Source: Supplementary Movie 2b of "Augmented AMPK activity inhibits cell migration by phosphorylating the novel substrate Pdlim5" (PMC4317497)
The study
The authors work with cultured mouse vascular smooth muscle cells (a line from the thoracic aorta of a p53-knockout mouse). They use siRNA to deplete the cells' own Pdlim5, a protein associated with the actin cytoskeleton, and replace it by adenovirus with an EGFP-tagged version: wild type (WT), S177A (serine 177 changed to alanine, so this site cannot be phosphorylated) or S177D (changed to aspartate, to mimic phosphorylation).

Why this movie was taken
It is one of three matched movies (a, WT; b, S177A; c, S177D) of single-cell migration without any AMPK activator. This one shows the S177A cells, sparsely spread on a collagen-coated glass dish. Imaging began 5 h after plating. It is a single panel of differential interference contrast (DIC) images in grey; no fluorescence is shown, so the EGFP is not visible. One image every 5 min for a total of 4 h. No clock or scale bar is visible in the frames supplied.

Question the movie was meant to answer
How do individual cells carrying S177A Pdlim5 move and change shape over 4 h, for comparison with the WT and S177D cells?

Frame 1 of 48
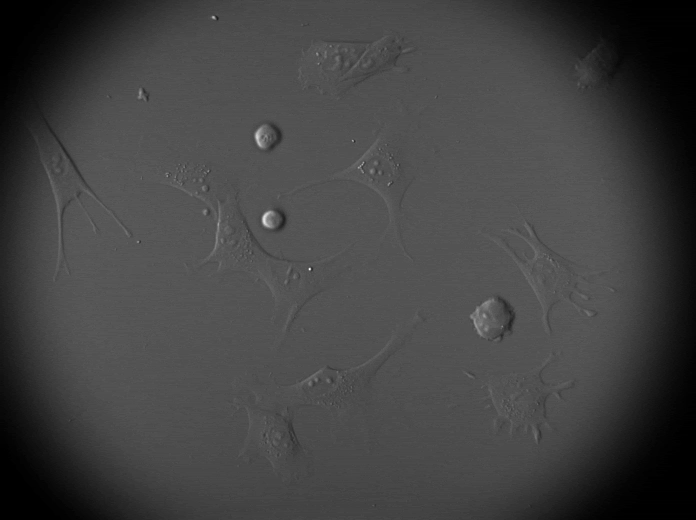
These vascular smooth muscle cells crawl singly over collagen, gripping it through integrin adhesions. In crawling cells generally, Rac- and Arp2/3-driven actin assembly pushes out a thin lamellipodium, while actomyosin stress fibres pull on the adhesions and retract the rear. Pdlim5, a PDZ-LIM protein, associates with this actin scaffold. Here the cells' own Pdlim5 is depleted and replaced with S177A, which cannot be phosphorylated at that site. With no AMPK activator added, the movie asks whether losing the basal phosphorylation at serine 177 alters protrusion, retraction or polarity.

About 5 h after plating, most cells have attached and spread thinly, but their shapes differ. Several are stretched between long, tapering arms with smooth, inward-curving edges, as expected when contractile tension pulls the margin between a few anchored points. In the close-up, one cell carries several narrow arms on opposite sides, some ending in small knobs. These could be new protrusions or retraction remnants; a single frame cannot tell. A neighbour is broader, with short spikes around its edge. Two small, smooth spheres are probably unattached or dying cells, and a larger, rough-edged round cell could be spreading late, dividing or blebbing. Direction and speed cannot yet be judged.

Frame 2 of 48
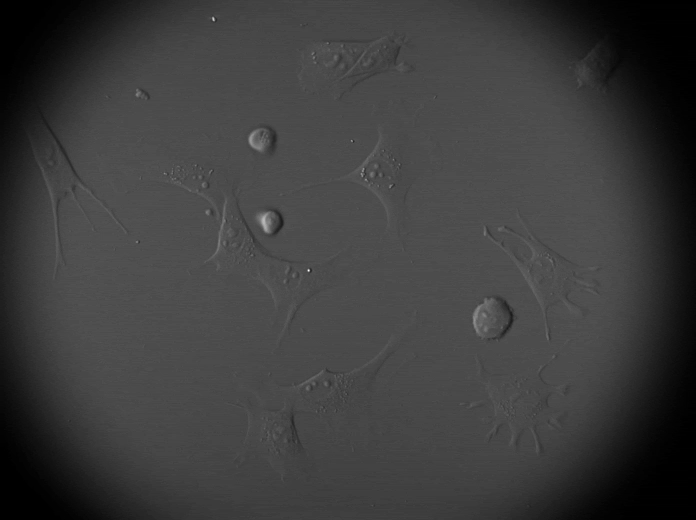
Over these 5 minutes the cells rework their edges while their bodies stay almost in place. The many-armed cell is changing on opposite sides at once. Its longest arm on one side has shortened, a neighbouring knobbed arm has flattened into a broader, fainter fan, and two arms on the opposite side now end in thicker tips. So its arms are not all the same: some are being withdrawn, probably by actomyosin as adhesions weaken, while the fan probably marks new branched-actin assembly. With activity on both sides, the cell has no clear single front yet.

Its spiky neighbour has also rearranged its projections, some longer and some bent, without shifting its centre. The large round cell has lost most of its coarse bulges and now has a finer fringe. Turnover this fast fits blebs drawn back by the cortex, and it has not flattened. Whether the S177A mutation causes this multipolar behaviour needs the WT comparison.

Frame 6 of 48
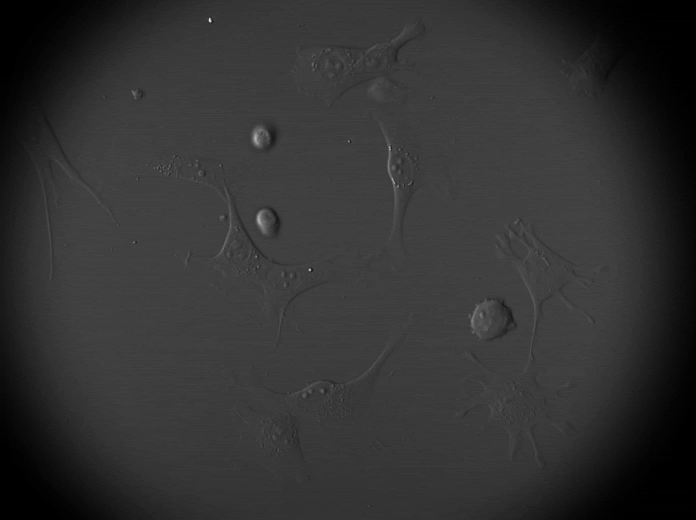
Two cells now show net movement as they drop competing protrusions. The triangular cell in the upper centre kept its long side arm taut at first, then lost most of it within a single 5-minute step, as if the distal adhesion had snapped free and actomyosin had recoiled the arm. Only after that release did its body shift clearly away from the arm, leaving a spindle with a smooth margin on the abandoned side. On the opposite, outer side a very thin, ragged-edged sheet extends well beyond the body. This is probably its lamellipodium, so the two ends may be the sides of a trailing edge rather than rival fronts. The cell at the far left has moved its body away from its two trailing arms, which now look longer, while a smaller arm between them has shrunk to a stub. Its tails are therefore detaching more slowly than its body advances.

The many-armed cell still has no single front: its long arm has been replaced by a cluster of short fingers. Its opposite arm met one from the spiky neighbour within about 5 minutes, and the joined strand later became thin and straight, which suggests tension. DIC cannot show whether an adherens junction formed or the arms merely overlap. The large round cell keeps changing its bulges without spreading.

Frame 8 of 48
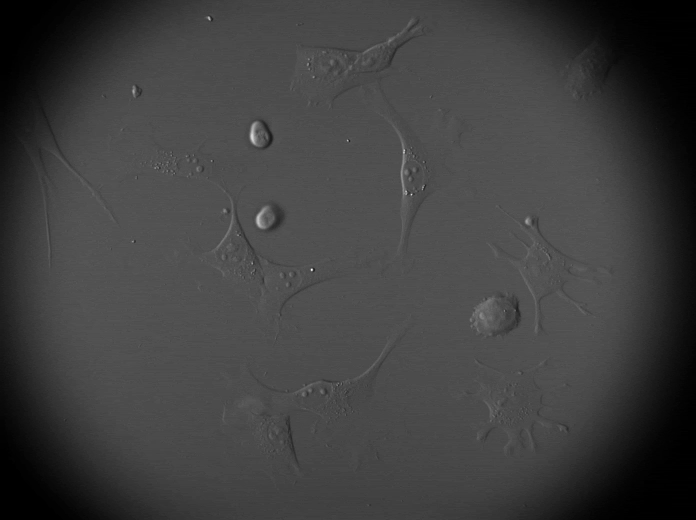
The contact between the many-armed cell and its spiky neighbour has failed. The taut strand thinned over the first 5 minutes and had parted by the end of the next 5, leaving the many-armed cell with a shorter arm and a gap between the cells. Contractile pull probably overcame a weak attachment, so this was a brief contact, with no sign of a lasting junction. The same cell's finger cluster has spread into separate arms; one thin thread could be a retraction fibre, and the round knob beside it a bleb or adhering debris. It still lacks one front.

The spindle cell's body has moved further toward the very thin, faint sheet on its outer side, while its opposite margin stays smooth and concave. This strengthens the reading of the sheet as its lamellipodium, with the arms marking the sides of a trailing edge. Its upper arm now reaches the cells above. The large round cell is slightly wider but still has not flattened.

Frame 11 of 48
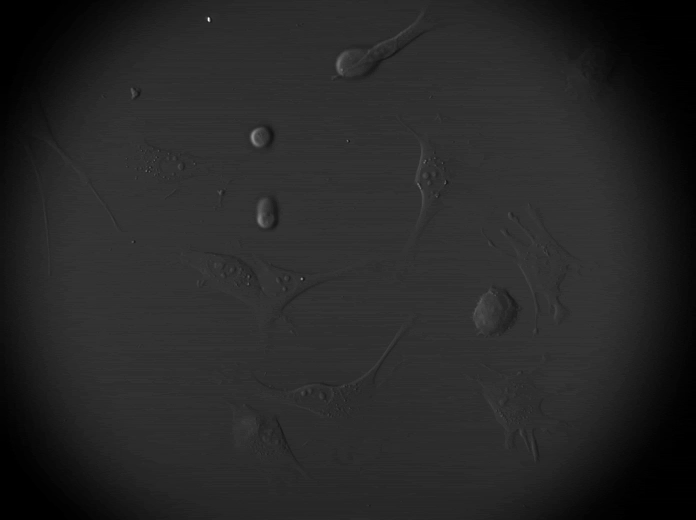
Tension won at several weakly held sites in these 15 minutes. The broader cell of the upper pair kept its spread shape at first, narrowed over the next 5 minutes, then drew into a smooth round body while its partner stayed stretched. Its adhesions probably released as cortical actomyosin contracted; mitotic entry or collapse could cause this. As it rounded, the spindle cell's upper arm lost its hold on the pair. The spindle's body kept moving toward its outer side, supporting a front there, though this dimmer frame could hide a faint lamellipodium. Its lower arm had meanwhile come up against a long arm from the right-hand cell of the central pair. Farther left, the other cell of that pair abruptly lost its taut upper arm and relaxed into an elongated shape. The granular cell beside that arm moved off the opposite way, so two neighbours separated.

The many-armed cell withdrew its long outer arm after the tip swelled and flattened, while a blunt lower protrusion lengthened. The knob I suggested might be debris vanished as its arm thickened, and other tips swelled in turn, so such knobs are probably transient cytoplasmic swellings or blebs. The spiky neighbour now has its longest projections at its lower end, a possible early polarity.

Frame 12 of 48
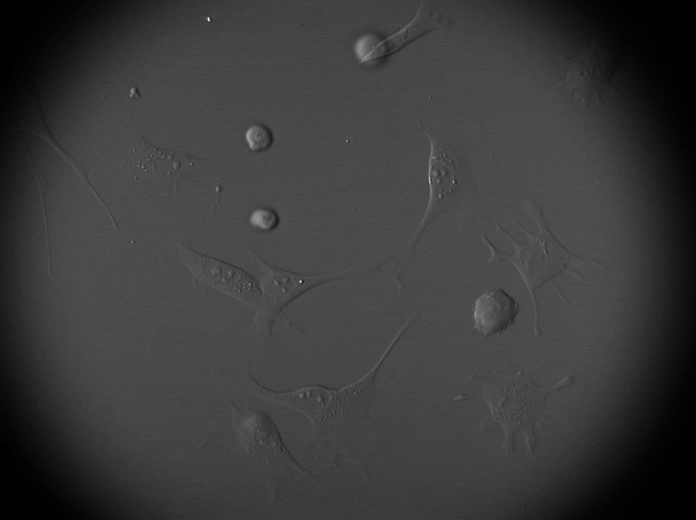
The cells keep replacing one set of attachments with another, and only some turn this into travel. The spindle cell's body has moved further toward its outer side, leaving a smooth, concave rear margin strung between its two arms, which supports that side as its front. Its actin cables probably contract along this margin while the arms still hold the collagen.

The many-armed cell has withdrawn its blunt lower protrusion and lost its knobbed tips, and its body looks broader, with a flatter upper arm and new projections on the outer side. The spiky neighbour's long lower projections have shortened while thick-tipped arms have appeared on both upper sides, so the early polarity I suggested did not last. Both remain multipolar.

The rounded cell of the upper pair has become a more complete, smooth sphere, shifted along its partner and blurred, so most of it now probably stands above the focal plane. Cells rounding for mitosis and cells rounding after partial loss of adhesion take similar shapes, both through actomyosin contraction (PMC10165398), so the image alone does not decide between them.

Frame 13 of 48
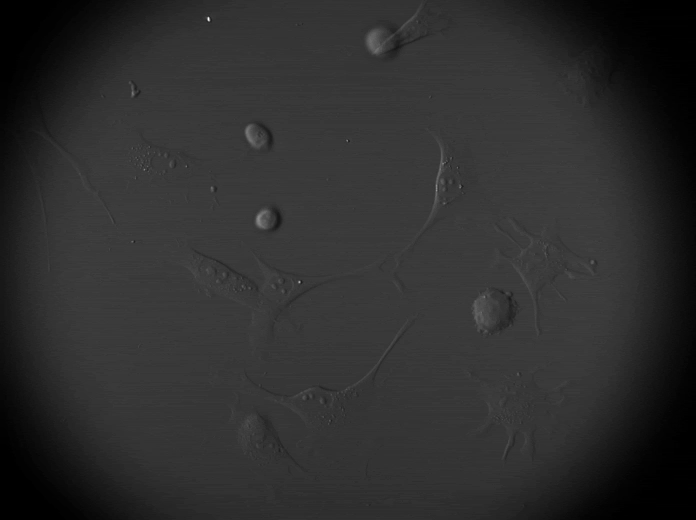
The many-armed cell has again swapped protrusions instead of committing to one. Its flat upper arm, described last time, has shrunk to a faint stub, and the forked inner arm has shortened. Two inner fingers have thickened, and the outer projections have been reshaped, with a small bleb-like knob at one tip. Its lower arm kept the same end point, so that adhesion is probably more stable than the others. The spiky neighbour has lost or thinned its thick-tipped upper arms while its two lower projections have lengthened. With opposing protrusions still appearing and failing, neither cell travels far.

The spindle cell, by contrast, has moved its body further outward, and its upper tip has drawn in while its lower attachment held. Slippage at the upper anchor probably let actomyosin shorten that arm. In the central pair, the thick lower protrusion has flattened into a faint, broader sheet, probably new lamellipodial spreading, although dimmer illumination exaggerates its faintness. The rounded upper cell has drifted further along its partner and has not respread, as either mitotic rounding or loose attachment would predict.

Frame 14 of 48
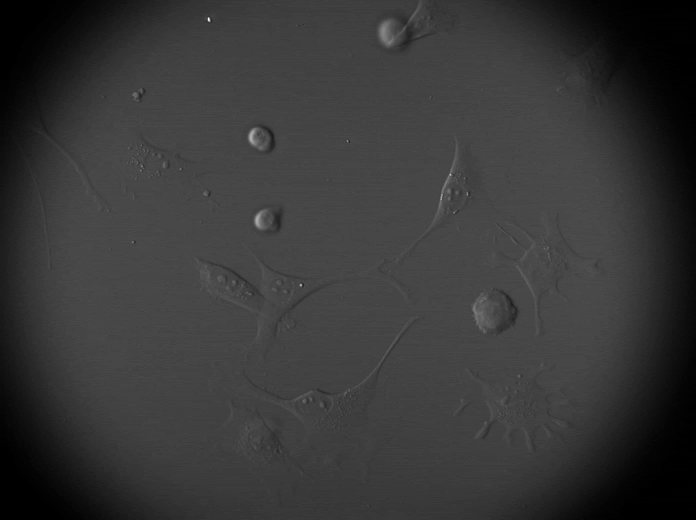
The many-armed cell is flattening and re-extending where it had just pulled back. The upper arm, which I described as reduced to a stub, has regrown as a forked protrusion, and a smooth concave edge now joins it to a broader outer arm that has lost its knob. Actin assembly probably rebuilt both tips, with tension bowing the margin between them. The lower arm still ends at the same spot. The spiky neighbour has replaced its two long lower projections with a row of shorter, thick-tipped ones, so it too remains multipolar.

The spindle cell has advanced outward again. Its curved upper tip has swung to the same side and straightened, consistent with release of the old anchor.

In the central pair, the faint lower sheet has narrowed into a thicker stalk without losing its reach, so the edge drew in sideways rather than retracting. The left cell has also narrowed as its far end drew in, probably by contraction. Below them, the compact cell looks flatter, but mainly because an out-of-focus body that had lain over it is clearing; its own nucleus and granules were already spread underneath, so this is not new spreading.

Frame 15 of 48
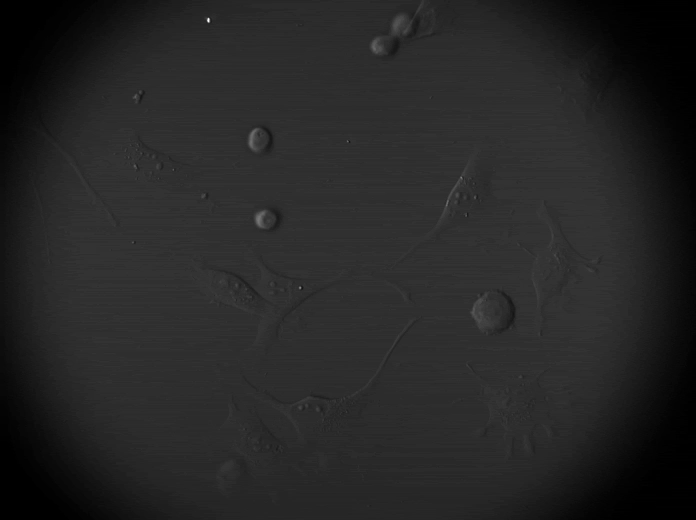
The rounded cell of the upper pair has probably divided. One blurred sphere has become two smaller, touching bodies beside the stretched partner within one frame, as expected when an actomyosin ring completes cytokinesis. That makes mitotic rounding the better explanation for its earlier detachment. No furrow or chromosomes were seen, and a loose cell could have drifted in: the out-of-focus body that had lain over the compact lower cell now sits beside it, so floating cells do move through the field.

The many-armed cell has simplified. Its inner side has lost all but one thin finger, probably as adhesions there let go, while its upper arm has lengthened, its outer arm keeps a forked tip, and its lower arm remains anchored. The body is now narrower and stretched between these arms, a possible step toward polarity, though a front is not established. The spindle cell has again carried its body and upper end outward, and its tail tip has parted from the central pair's arm, ending another temporary contact. The spiky neighbour looks less extended, but dim illumination may hide thin projections. The large round cell has a smoother margin and remains unspread.

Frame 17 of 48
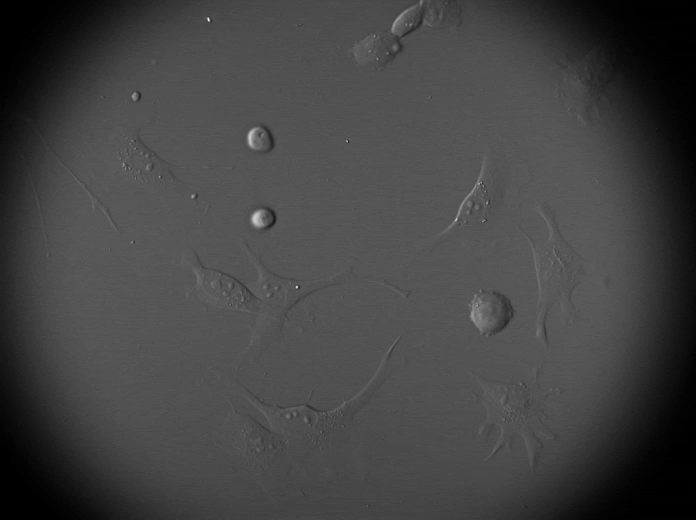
The upper rounded cell's two products are settling back onto the collagen, which strengthens the case for division over loose attachment. The lower body first sharpened into focus while still round, then flattened into a broad, rough-edged patch, and the other became a spindle. They still meet at a narrow neck, possibly a midbody bridge, although DIC cannot identify it. Respreading suggests that integrin adhesions are re-forming as mitotic cortical tension falls. The blurred body near the lower cells vanished within one frame, as expected of a floating cell.

The many-armed cell first withdrew its forked outer arm, then broadened along its outer side. Its inner finger now continues into a smooth, probably tensed margin running to the lower arm, a clearer but still tentative front–rear arrangement. The spindle cell's body keeps moving outward, while its lower tail has become faint and ill-defined toward its end, so it may be flattening or partly letting go there. The lower central cell's long arm has shortened, probably by tail release, and its body has moved away from its smooth, arched upper margin, making it another slow traveller. The spiky neighbour remains multipolar.

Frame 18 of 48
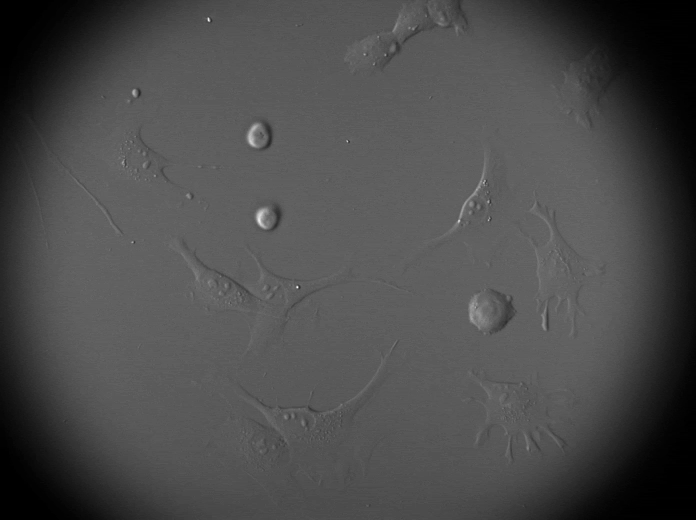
The many-armed cell has rebuilt its lower end, which weakens the front–rear arrangement I tentatively suggested. Its smooth inner margin has broken up as the inner finger drew back, and the long-lived lower arm has shortened slightly beside several new narrow fingers. Its upper tip has splayed into spikes, and an outer projection has thickened. Local actin assembly is probably building new contacts as older adhesions slip, so the cell stays multipolar. The spiky neighbour now carries most of its strong projections in a lower fan, but its earlier bias there did not last.

The spindle-shaped product of the presumed division has flattened and broadened while staying joined to its sister, consistent with continued post-mitotic spreading. The spindle cell barely moved, but a faint, ragged edge now shows well beyond its body on the lower outer side, probably the rim of its thin lamella. The large round cell is smoother, with one prominent bulge, and remains unspread.

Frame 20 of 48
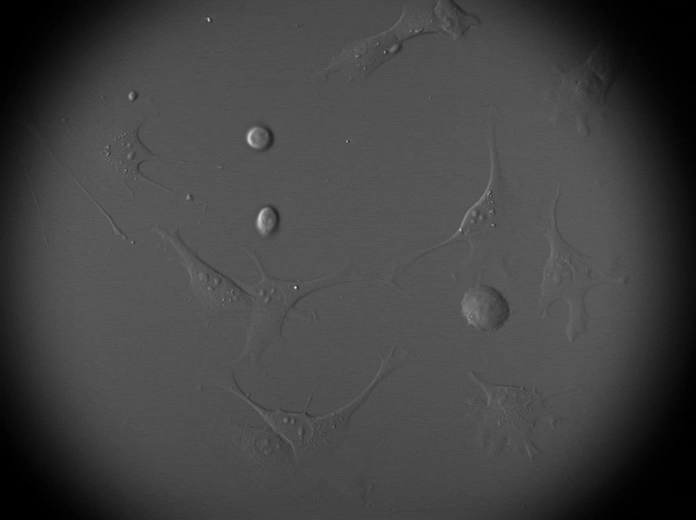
The many-armed cell is gathering its scattered protrusions into fewer, longer ones. Its splayed upper tip first became a single blunt arm, then extended into a thin taper. The outer side put out several fingers that merged into one stalk, and most of the lower fingers gave way to a broad limb beside a smooth arch. Actin assembly probably extended the surviving tips while tension bowed the margins between them. The cell is better organized, but with three main arms it still lacks one front.

The granular upper-left cell has moved outward again, leaving a deep concave rear between thin tails, so its body outruns detachment. Farther left, the far-left cell's two old tails still lie across the collagen, although its body has passed into the dark margin. The spindle's tail has sharpened again and meets a thin strand at the end of the central pair's arm, though overlap and adhesion look alike here. The lower post-mitotic cell has elongated away from its sister, suggesting migration is resuming. The spiky neighbour's lower fingers have shortened and partly merged into a faint sheet while its upper margin has drawn into a smooth line, a possible rear. The large round cell remains unspread.

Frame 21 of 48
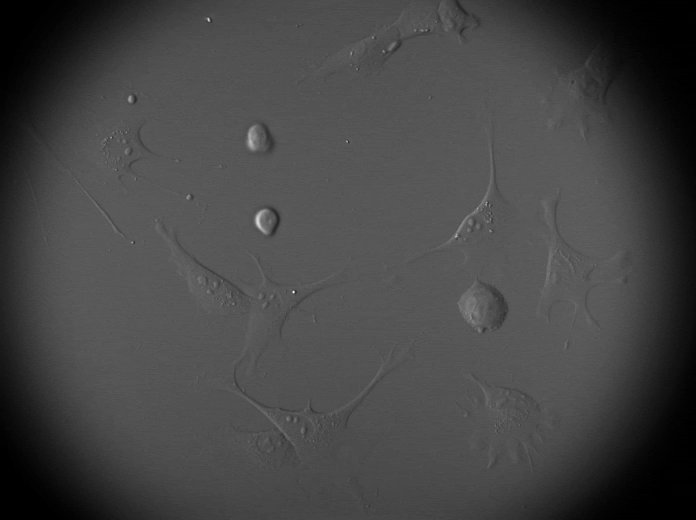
The many-armed cell is reworking the three-armed arrangement I described last time. Its thin upper taper has flattened into a broad, forked tip, and its outer stalk has become a faint lobe beside a separate knobbed finger, probably through local actin assembly. Meanwhile its broad lower limb has shrunk to a narrow, curved arm. A small piece lies near the limb's former tip, joined to the cell by a very thin thread, so it is probably a still-attached adhesion site on a retraction fibre. Its inner margin has smoothed, yet spreading tips on two sides still give no single front.

The spiky neighbour carries a row of radial fingers around a broader lower edge, opposite an upper margin that is now a smooth arc, so a front–rear bias is clearer than before. The spindle cell's tail has drawn back from the central pair's strand and become thinner, while its body has moved toward that tail and its upper arm has stretched into a long, taut strand. The upper arm may now be acting as the rear, so its outward course has stalled or is turning. The large round cell has gained a pointed projection on top and small bulges below, so its cortex is active, but it has not spread.

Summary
These smooth muscle cells crawl singly by assembling actin at their edges, gripping collagen through adhesions and pulling on those grips with actomyosin. The notes follow frames 1–21, the first 100 of 240 minutes; the remaining frames were viewed afterwards. In the first 100 min this cycle carried four cells. The far-left cell's body left its tails behind within about 25 min and passed into the dark margin. The spindle cell moved outward until about 80 min. A granular upper-left cell parted from its neighbour at about 45–50 min and travelled about two-thirds as far as the spindle, and a lower central cell crept about 40% as far.

The many-armed cell replaced protrusions every 5–15 min, made a brief contact that parted by 35 min, and moved only about an eighth as far as the spindle; its spiky neighbour also shifted little, though it had a smooth upper margin by 100 min. One upper cell rounded at about 50 min, probably divided by 70 min, and respread by 80 min. Neighbours did not act in synchrony. Later, the many-armed cell did travel outward (from about frame 26), the spindle reversed, and the large round cell was still round at frame 48.

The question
S177A cells ranged from nearly stationary and multipolar to clearly migrating in one dish (frames 1, 8, 13, 17, 21), and single cells changed state over 4 h. So they can protrude, contract and migrate, with fronts that are often short-lived. In the matched movies over the same 100 min, the fastest of seven WT cells went about as far as the S177A spindle, whereas the fastest of six S177D cells went little more than half as far and most S177D cells stayed near their starting points with many arms. This fits other work in which AMPK phosphorylation of Pdlim5 at S177 suppresses Rac1–Arp2/3 signalling and S177D reduces lamellipodia and migration (PMC8342753), and gives no sign that S177A itself blocks movement or causes the multipolar shape. With so few cells, one field per variant and cells leaving view, it is a comparison by eye, not a test. DIC also hides Pdlim5 and adhesions, and the scale is unknown.

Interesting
1. The far-left cell's tails stayed on the collagen for over an hour after its body moved off, but they were not passive. Between frames 8 and 21 one shortened, while the other swelled along its length and its tip crept back out toward its original position. Rear arms may be able to protrude again rather than only detach. I am confident of the persistence and the movement, but not of the cause or any link to S177A. Imaging paxillin and a membrane marker, with calpain or ROCK inhibition, in all three variants would test it.

2. Round cells here have different fates. The presumed mitotic cell stayed round for about 20–25 min; the large one never flattened in 4 h although its cortex kept changing; and one of the two small spheres, round and smooth for over 2 h, put out bulges and spikes from about frame 30–33 and was partly spread by frame 46. Roundness therefore does not mean death. The large cell could be arrested in mitosis, poorly adherent or dying; a histone reporter and a caspase dye would distinguish these.

3. The spindle cell's course stalled between frames 17 and 21, and later it turned: by frame 48 its body had moved back up and away, trailing a long tail on the side that had been its front. Its lower tail had touched a central cell's arm by frame 10, parted by frame 15, and met its end strand again at frames 19–20, so a tether may have redirected it, but the large round cell also lay in its path. This is a guess. Laser-cutting the tail while imaging Rac activity would test it.

